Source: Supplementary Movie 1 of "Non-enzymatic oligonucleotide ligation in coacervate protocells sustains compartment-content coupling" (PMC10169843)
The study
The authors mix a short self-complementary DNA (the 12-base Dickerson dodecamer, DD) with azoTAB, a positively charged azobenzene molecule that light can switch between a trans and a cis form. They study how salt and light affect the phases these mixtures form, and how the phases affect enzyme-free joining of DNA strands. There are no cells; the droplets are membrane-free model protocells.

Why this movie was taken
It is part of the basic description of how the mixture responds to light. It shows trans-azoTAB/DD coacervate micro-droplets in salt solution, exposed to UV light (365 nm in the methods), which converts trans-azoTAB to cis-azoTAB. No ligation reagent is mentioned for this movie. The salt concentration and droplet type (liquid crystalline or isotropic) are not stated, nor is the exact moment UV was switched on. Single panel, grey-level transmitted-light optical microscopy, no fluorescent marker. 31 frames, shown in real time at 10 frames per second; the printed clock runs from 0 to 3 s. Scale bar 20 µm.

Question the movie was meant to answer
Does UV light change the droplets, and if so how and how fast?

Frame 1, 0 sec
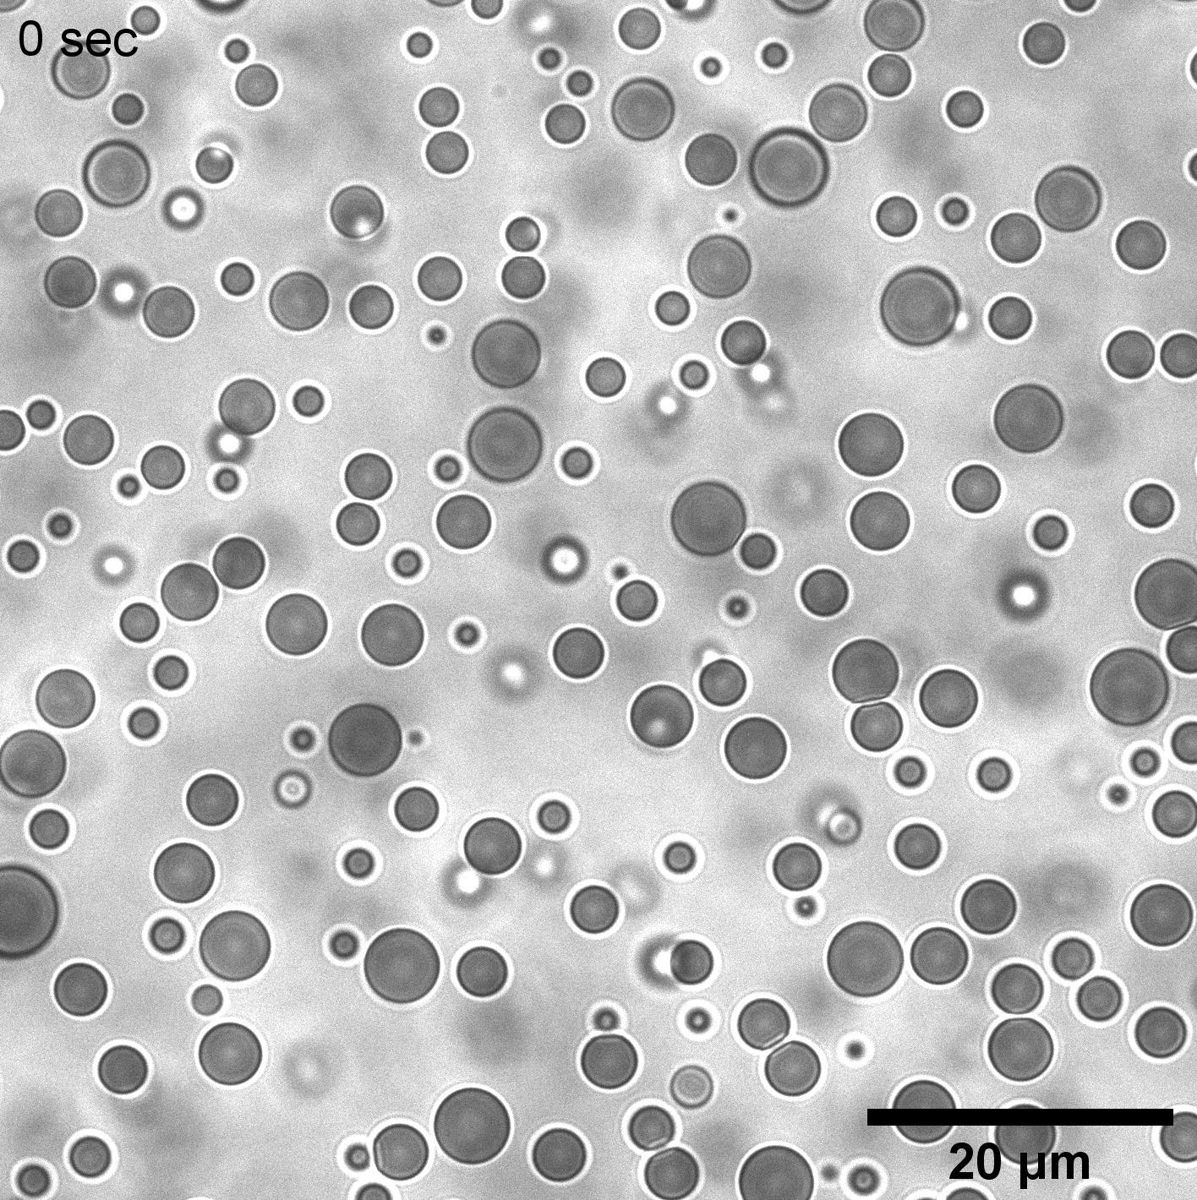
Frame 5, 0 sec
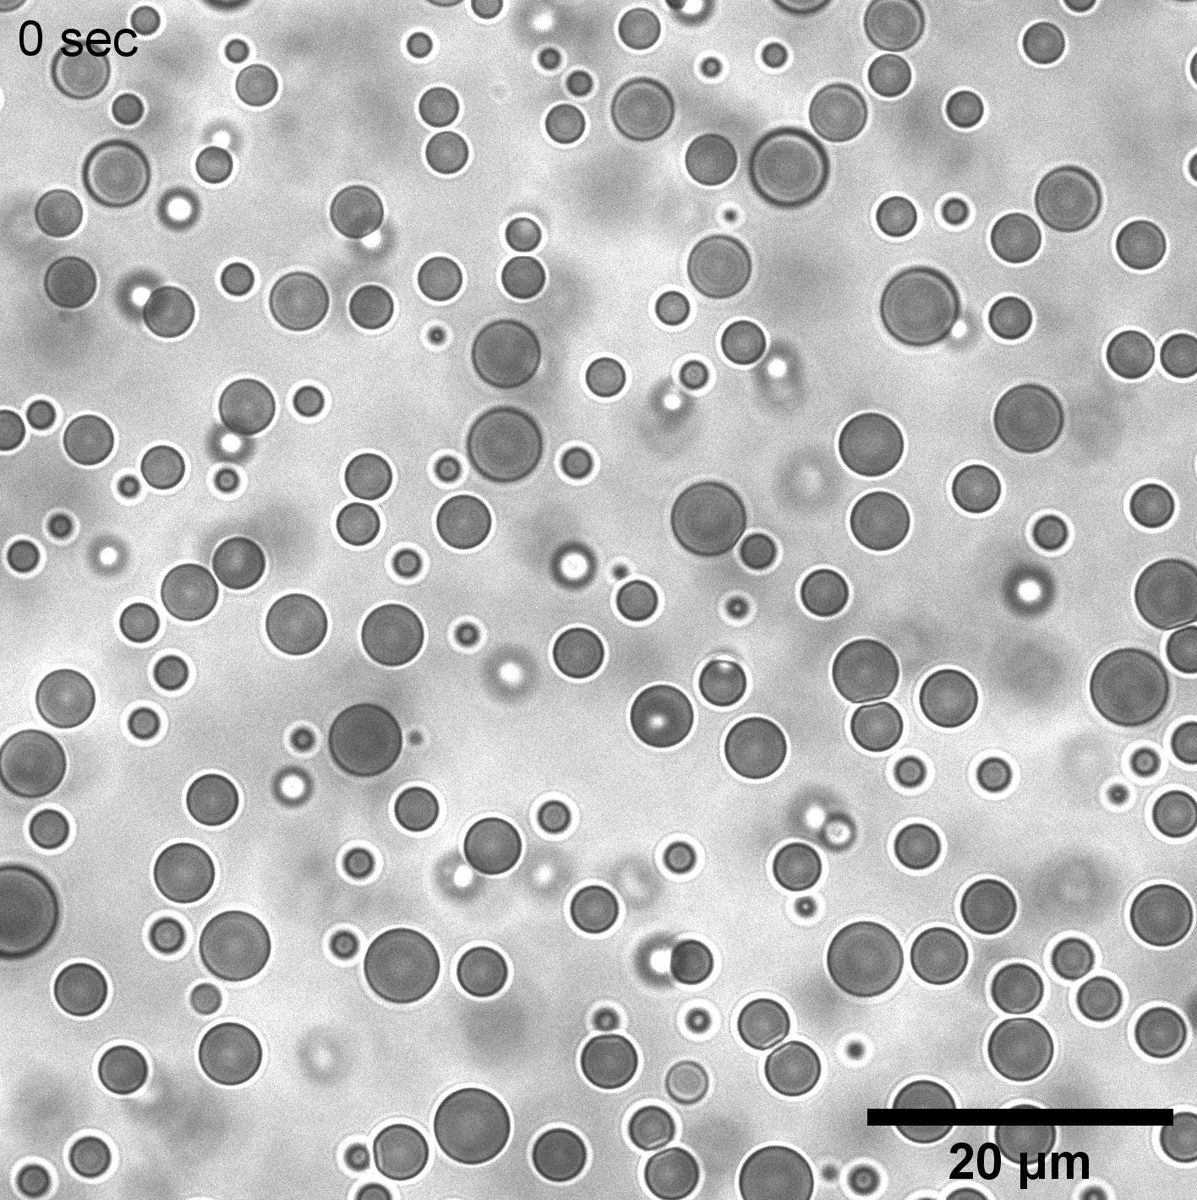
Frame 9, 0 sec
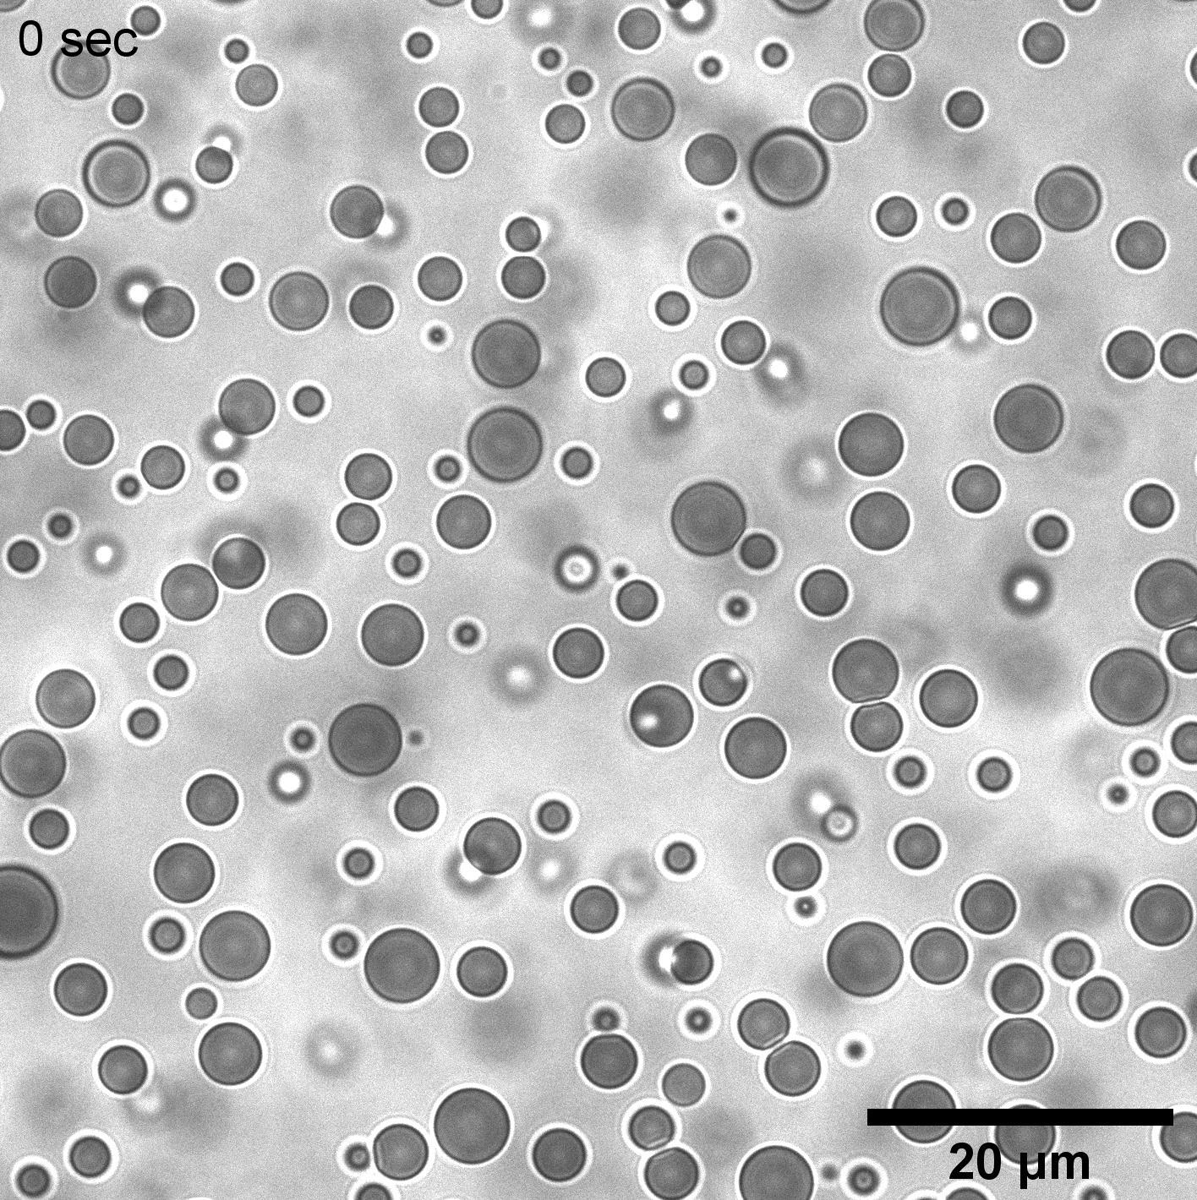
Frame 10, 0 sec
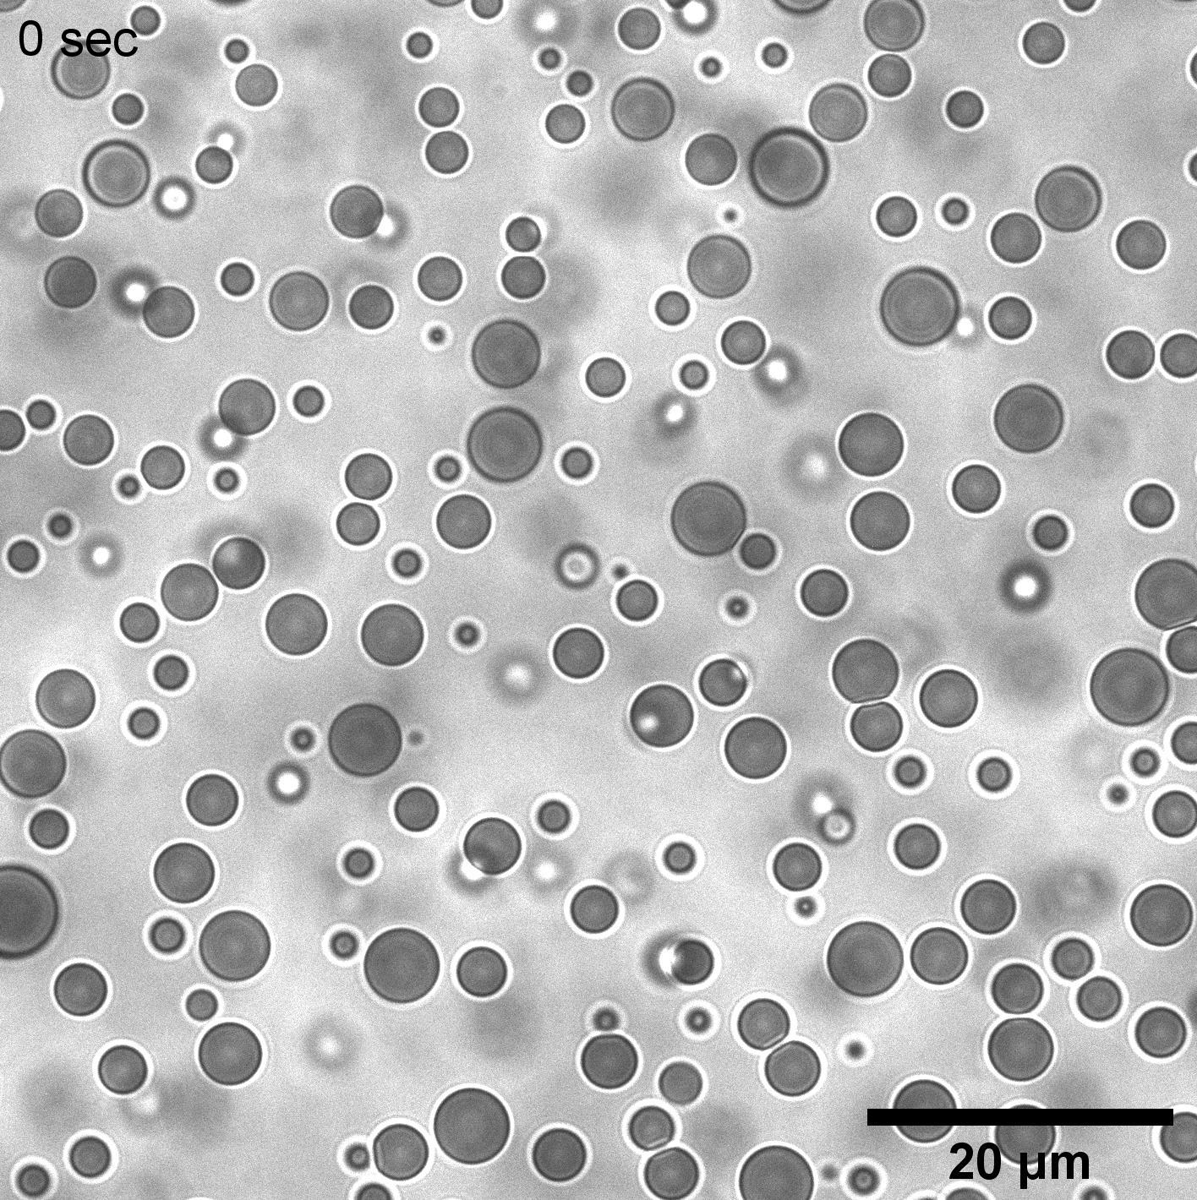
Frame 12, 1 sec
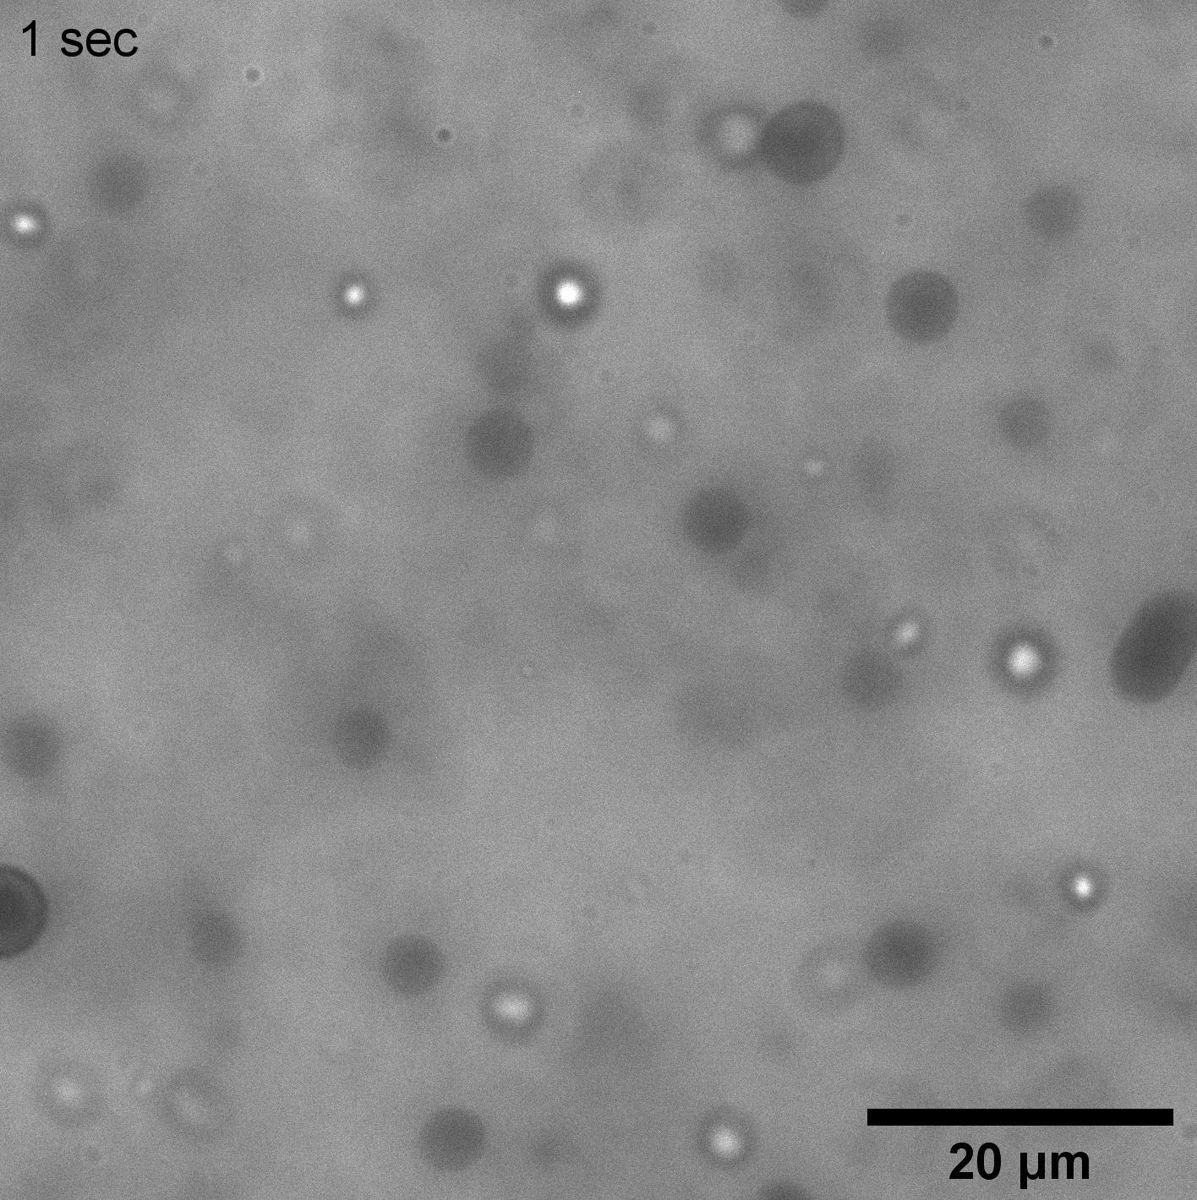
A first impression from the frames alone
Contacts that were stable for a second lose their coalescence barrier almost together. Seen: many pairs stay separate behind a fixed contact line through frame 10, then by frame 11 some have merged completely, others are caught with before and after outlines in the same exposure, and a few merge by frame 12. Established: coalescence needs drainage or rupture of the intervening film, and surface charge can resist it. Inference: the light changes the interface (charge, tension or viscosity) at least as early as it dissolves larger droplets, since many fusing droplets still keep much of their volume. Fusion before dissolution would briefly mix the contents of neighbouring protocells, which the background does not mention.

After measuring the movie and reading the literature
UV light makes neighbouring DNA droplets suddenly fuse
Droplets of DNA and a light-switchable cation sit motionless side by side for a second, then, in the first video frame affected by UV, 8 of 17 close pairs fuse and the other droplets move slightly toward their neighbours, while all of them are already beginning to dissolve.

What cannot be tested comes first: there is no UV dose series, charge or tension measurement, content label or fast imaging, so the cause and the order of events remain inferred.

The observation itself holds. I listed all fitted in-focus pairs closer than 0.46 um in frame 10, leaving 17. None fuses in the 0.9 s before UV. In frame 11, where brightness drops, 8 of 17 have fused: three as sharp single circles and five with old and new outlines in one exposure, scored by eye. One more merges by frame 12. All eight have two sizeable partners (8 of 12 such pairs); none of the five pairs with a tiny partner fuses. Sharply merged pairs leave no ghosts, so this is not video blending.

The interpretation needs two changes. First, these were mostly not stable contacts. Six of the eight fusing pairs had a fitted gap of 0.09-0.30 um, close to optical resolution, and two had flat contact lines where a film barrier is likelier. Droplets were arrested: they moved hundreds of times less than free ones should, probably because they had settled on the coverslip. In the UV frame, 64 unfused droplets shifted about 0.1 um toward their nearest neighbour. Their far edges receded more and near edges less than their sides, by equal amounts, with no such effect one frame earlier. That is movement, not one-sided shrinkage. Four isolated droplets went the other way, so no long-range pull is claimed.

Second, fusion does not precede dissolution. Four fused droplets hold 0.80-0.87 of their parents' volume, and unfused droplets of like size 0.76-0.89.

Repetition is weak. In Movie 3, also UV, one clear and one probable fusion occur among about eight close pairs. Without UV, 7 of 7 pairs in Movie 2 stay apart over 30-60 s, though an incoming droplet did fuse with one member.

The source paper comes close. Supplementary Fig. 9a shows a two-lobed body becoming a sphere under UV before dissolving, described as a liquid-crystalline to isotropic change. Figs 1, 3 and 4 and Supplementary Figs 2 and 10 show no UV fusion of neighbours. A different azobenzene-DNA condensate also becomes fluid before dissociating.

I conclude that this is a real, fresh case of a known kind: light loosens binding, arrested droplets move, and near neighbours merge while shrinking. The remaining new part is the collective burst and the measured approach, in one field. Fast imaging at low UV dose with two DNA colours would settle cause and mixing.

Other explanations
1. Loss of a charge/tension/film barrier at stable contacts (first reader): about 20% as sole cause. For: two pairs with flat contact lines; pairs stable without UV. Against: 6 of 8 fusing pairs had a gap; no charge or tension data; in Movie 2 droplets containing partly cis azoTAB (42% at blue equilibrium) keep neighbours apart, so some cis is not enough.
2. LC to ISO fluidisation before dissolution (authors' account in Supp. Fig. 9a): about 30%, overlapping with the best explanation. For: shown by the authors; ISO fusion takes 0.04-0.08 s. Against: Movie 1 droplets are round and textureless, like 350 mM ISO droplets; salt unstated.
3. Approach driven by dissolution gradients (diffusiophoresis, Marangoni flow) or capillary/adhesive pull, as the driver of movement: about 35%, compatible with the best explanation. For: directed translation. Against: no gradient or flow measured.
4. One-sided dissolution or halo bias faking approach: about 7%. Predicts no extra recession of the far edge; 1.44+-0.25 px is seen.
5. Focus shift or projection overlap: under 5%; merged droplets are single sharp circles larger than either parent.
6. Video frame blending: under 3%.

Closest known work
PMC10169843 (source, opened): nearest. Supp. Fig. 9a-b shows UV merging before dissolution in the same chemistry. Left over: many separate neighbours at once, arrest beforehand, measured approach and volume budget.
PMC12078559 (opened, passages): azobenzene-DNA nanostructure condensates go gel, liquid, dissociated under UV, rounding up before dissociating. Same: UV fluidises first. Differs: azobenzene within DNA sticky ends, heated, slower; no neighbour-fusion burst in the passages read.
PMC11223496 (opened, passages): simulations of liquid condensates moving in chemical gradients, with fusion and shrinkage of droplets driven together near a fuel source. Relevant to the approach; no light or mutual attraction during dissolution in the passages read.
PMC13183982 (opened, passages): UV on poly-T DNA/polylysine condensates arrests fusion by thymine dimers; opposite sign.
PMC11053090 (opened, abstract passage): surface charge and stability against coalescence; supports the film rival only in general.
PMC6005886, PMC13030142 (search results only): triggered coalescence of Pickering emulsions; light-triggered coacervate dissociation.

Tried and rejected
Earlier count of "11 of about 20": dropped, because it added pairs chosen after they were seen to fuse; the fixed list gives 8 of 17. "Fusion before dissolution": not supported; like-sized isolated droplets lost as much volume. Timing within the exposure from outline darkness: unreliable (0.17, -0.21, 0.33, 0.51). Bright-blob positive control for mobility (about 9,800 nm2): detector also took non-floating spots, so only rough. Volume ratio 1.16 in a check used one droplet twice; remeasured as 0.86. Drift: median only about 0.3 px. One-sided shrinkage as the cause of apparent approach: rejected. Four droplets with the nearest neighbour 60-200 px away shifted away from it (-1.56+-0.48 px); too few to interpret, but against a long-range attraction.

